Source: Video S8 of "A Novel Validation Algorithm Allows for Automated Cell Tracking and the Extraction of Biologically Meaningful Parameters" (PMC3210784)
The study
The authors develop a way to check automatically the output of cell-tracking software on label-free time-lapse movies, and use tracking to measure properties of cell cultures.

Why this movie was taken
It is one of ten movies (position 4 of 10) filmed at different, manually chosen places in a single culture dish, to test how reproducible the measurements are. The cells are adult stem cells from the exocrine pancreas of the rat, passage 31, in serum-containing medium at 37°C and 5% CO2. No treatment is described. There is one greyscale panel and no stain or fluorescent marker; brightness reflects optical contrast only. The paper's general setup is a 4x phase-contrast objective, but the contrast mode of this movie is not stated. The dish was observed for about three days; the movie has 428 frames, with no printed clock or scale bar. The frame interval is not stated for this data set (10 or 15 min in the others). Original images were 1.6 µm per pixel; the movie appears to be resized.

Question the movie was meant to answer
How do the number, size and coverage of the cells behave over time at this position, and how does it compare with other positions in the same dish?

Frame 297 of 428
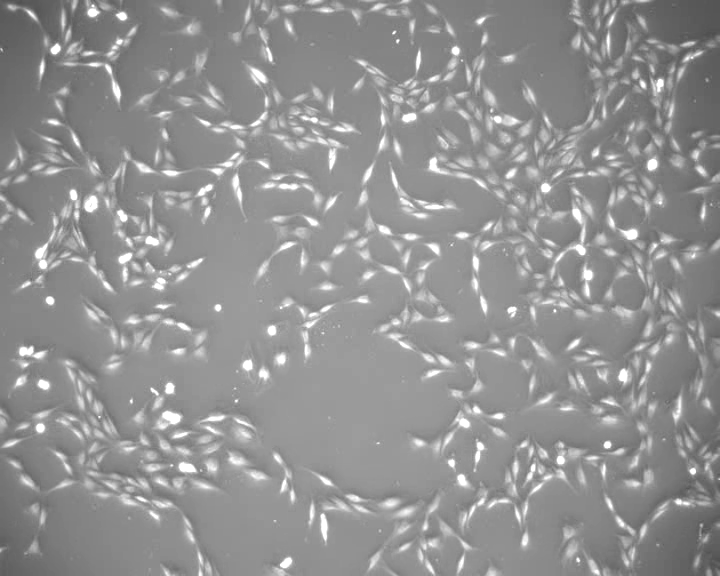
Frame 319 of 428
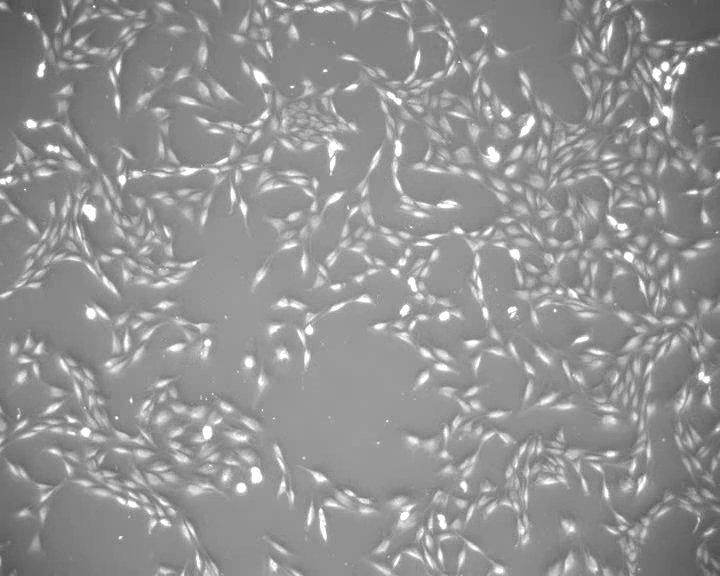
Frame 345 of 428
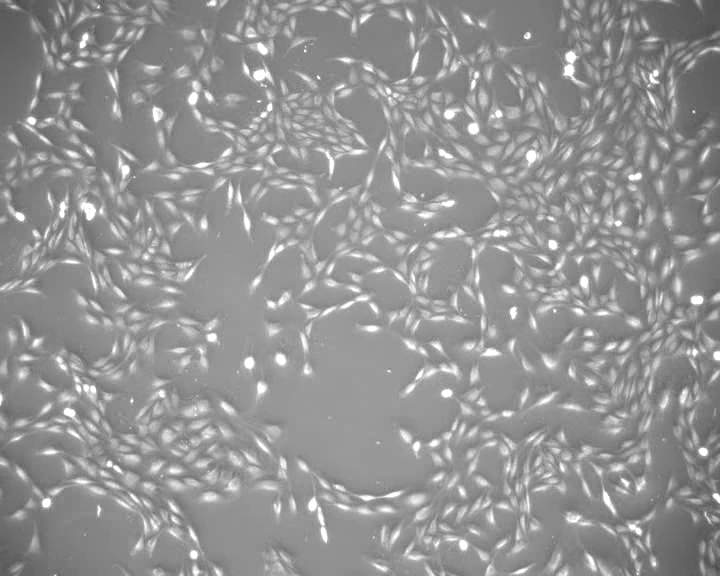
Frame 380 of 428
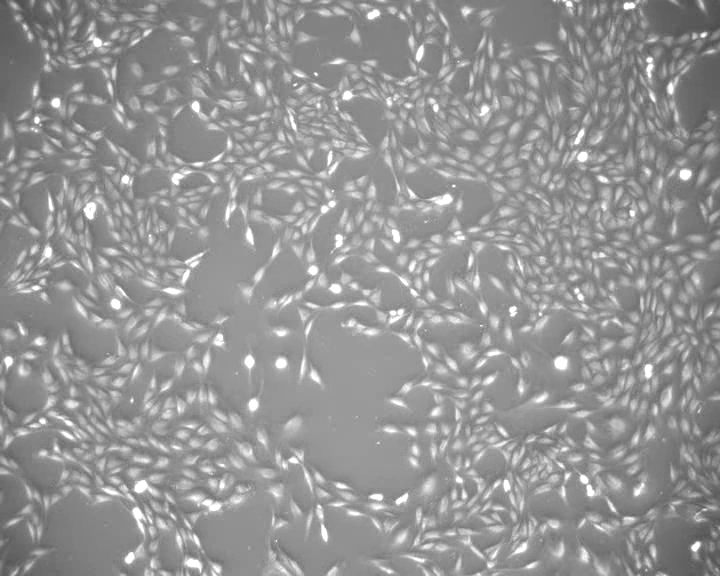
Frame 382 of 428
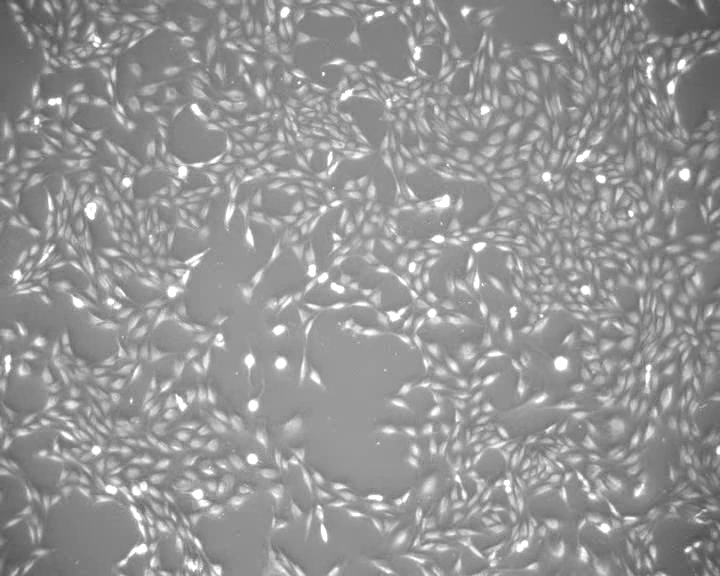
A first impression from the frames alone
A closing gap seems to leave a concentric whorl with a persistent small bright body near its core. A round hole lined by curved cells at 293–306 narrows to a ring by about 330 and is hard to see at 345. By 379–384, cells at nearly the same place are arranged in arcs around it, with a small bright body at or beside the centre through 391 and possibly 406. The cells may keep the circumferential alignment they had around the hole, producing an orientational defect as the sheet closes. In other monolayers, such defects are associated with extrusion or death. That the body is a dying cell trapped or squeezed there is inference.

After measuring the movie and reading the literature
Some closed holes leave faint ring-shaped cell alignment
After small holes in a growing sheet of spindle-shaped stem cells close, about one site in five stays unusually ring-like for some hours, but the bright blob at the highlighted ring was already on the hole's edge before it closed, so closing did not squeeze it out.

What cannot be tested here comes first: with no label or perturbation, neither the cause of any ring nor the death of any cell can be shown.

Elongated cells tend to lie along a free edge, so a round hole is ringed by cells lying end to end. The first reader saw such a hole close and leave a whorl with a bright body near its core, and suggested a defect made by closure, with the body perhaps squeezed there.

The hole and its closing are real. It is round at 293-306, a ring by 324-336, with a dark remnant to about 357, and arcs can be seen at 372-408. Drift is negligible. While it is open the surrounding cells make a full turn (+1) in 58% of measurements, against 2% elsewhere; afterwards this is 5-7%, with +1/2 the commonest non-zero value. The remaining ring order is only at the 54th-94th percentile of comparable sites, so this whorl is weaker than it looks.

The body contradicts the story. A rim cell divides at 297-301; a daughter stays bright, draws in, and is compact by 324, with the hole still open. It is followed to 411, less surely across divisions at 361-367. This meets one of the first reader's own refuting conditions. Long-lived bodies lay within 18 px of 16 of 95 closed gaps, not clearly above matched sites, and 12 of the 16 were there before closure. Position 7 has a striking ring with a bright object, which also came first.

Part of the alignment idea survives. Leaving out the highlighted gap, 20 of 91 closed gaps in four fields exceed the matched 95th percentile for ring order 33 frames later, against about 5 expected; the mean excess is 0.059 [0.028, 0.090]. Gaps more ring-like while open stay more so (rho 0.28, p=0.007). But only 55 of 91 exceed the matched median, the main movie and position 7 are near even, and by 60 frames the site-by-site link is gone (rho 0.12, p=0.37) although the mean stays at 0.050. Excluding gaps that re-opened lowers both means. Sites with no residual hole still show it (n=37). Density was not matched.

The source paper plots coverage, number, size and lifetime; searches of its text found no alignment result, and Figure S1 could not be opened. Circumferential alignment at closing wounds is known in fibroblasts. What remains new is small: a measured, partial after-image at a minority of spontaneous holes in one dish, and no evidence that closure traps or kills a cell.

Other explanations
1. A defect made by closure extrudes or kills a cell. For: bright body near the ring. Against: compact at 324 with the hole open; persistent bodies within 12 px of 5 of 95 closed gaps (2-8% expected by movie) and within 18 px of 16 of 95 (8-17% expected); 12 of those 16 predate closure. Four of 16 appeared afterwards, and the tracker breaks long tracks, so a small effect is not excluded. Nearness to measured defects was not tested. 7%.
2. The open hole's edge geometry kills rim cells. For: body formed on the rim. Against: n=1, no enrichment, no death marker. 10%.
3. The body is an obstacle that cells wrap around. For: position 7, where a bright object enters before the ring. Against: in the target the ring at 293-306 predates the body; mean effect survives masking bright cells. Ring order around bodies away from gaps was not tested. 15% as contributor.
4. Chance arrangement at the target. For: 54th-94th percentile. Against: population excess. 50% for this one ring.
5. Artefact or residual holes. For: excess falls when re-opened gaps are dropped. Against: no drift, seen before 382, no-hole subset positive. 12% for the whole population effect.
6. Filled gaps differ from older sheet in density or cell age, giving ring order without memory. For: null sites are long-filled; memory test null at 60 frames. Against: tangential rises while radial falls. Density not matched. 15%.

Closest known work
Nearest opened: PMC4799373 (passages), fibroblasts in 3D collagen align and migrate circumferentially around a closing wound. Same: tangential edge alignment. Differs, and left as new: a 2D growing sheet with spontaneous holes, and measured orientation after closure.
PMC3764044 (passages): fibroblasts fill pores as tensioned chords and closure reorganises matrix. Differs: scaffold pores, no orientation memory in passages read.
PMC10372565 (passages): fibroblasts on ridges imposing +1 defects; cites Saw 2017 for defects driving death. Differs: imposed pattern, no holes.
PMC5439518 (Saw 2017): could not be opened; known only through that citation.
PMC8767198, PMC10112887, PMC12247727, PMC13469578: abstracts only; alignment in bounded shapes, modelled extrusion at defects, apoptosis changes at glioma defects, and defects opening holes.

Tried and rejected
Winding at single frames and centres was too noisy; pooled instead. The first body detector gave no output; replaced. The first null used sites anywhere in the frame, where only 4-24% of gaps exceeded its 95th percentile by movie and lag; replaced by sites 28-80 px away, gap-free for 30 frames. Order and winding code recovered a synthetic ring (+1, 1.00) and stripes (0, 0.00). Body enrichment not found. Site-by-site memory at 60 frames not found. Defect charge was not computed for the other gaps. Of eight literature searches, three were mostly off-topic (29, 30, 37).

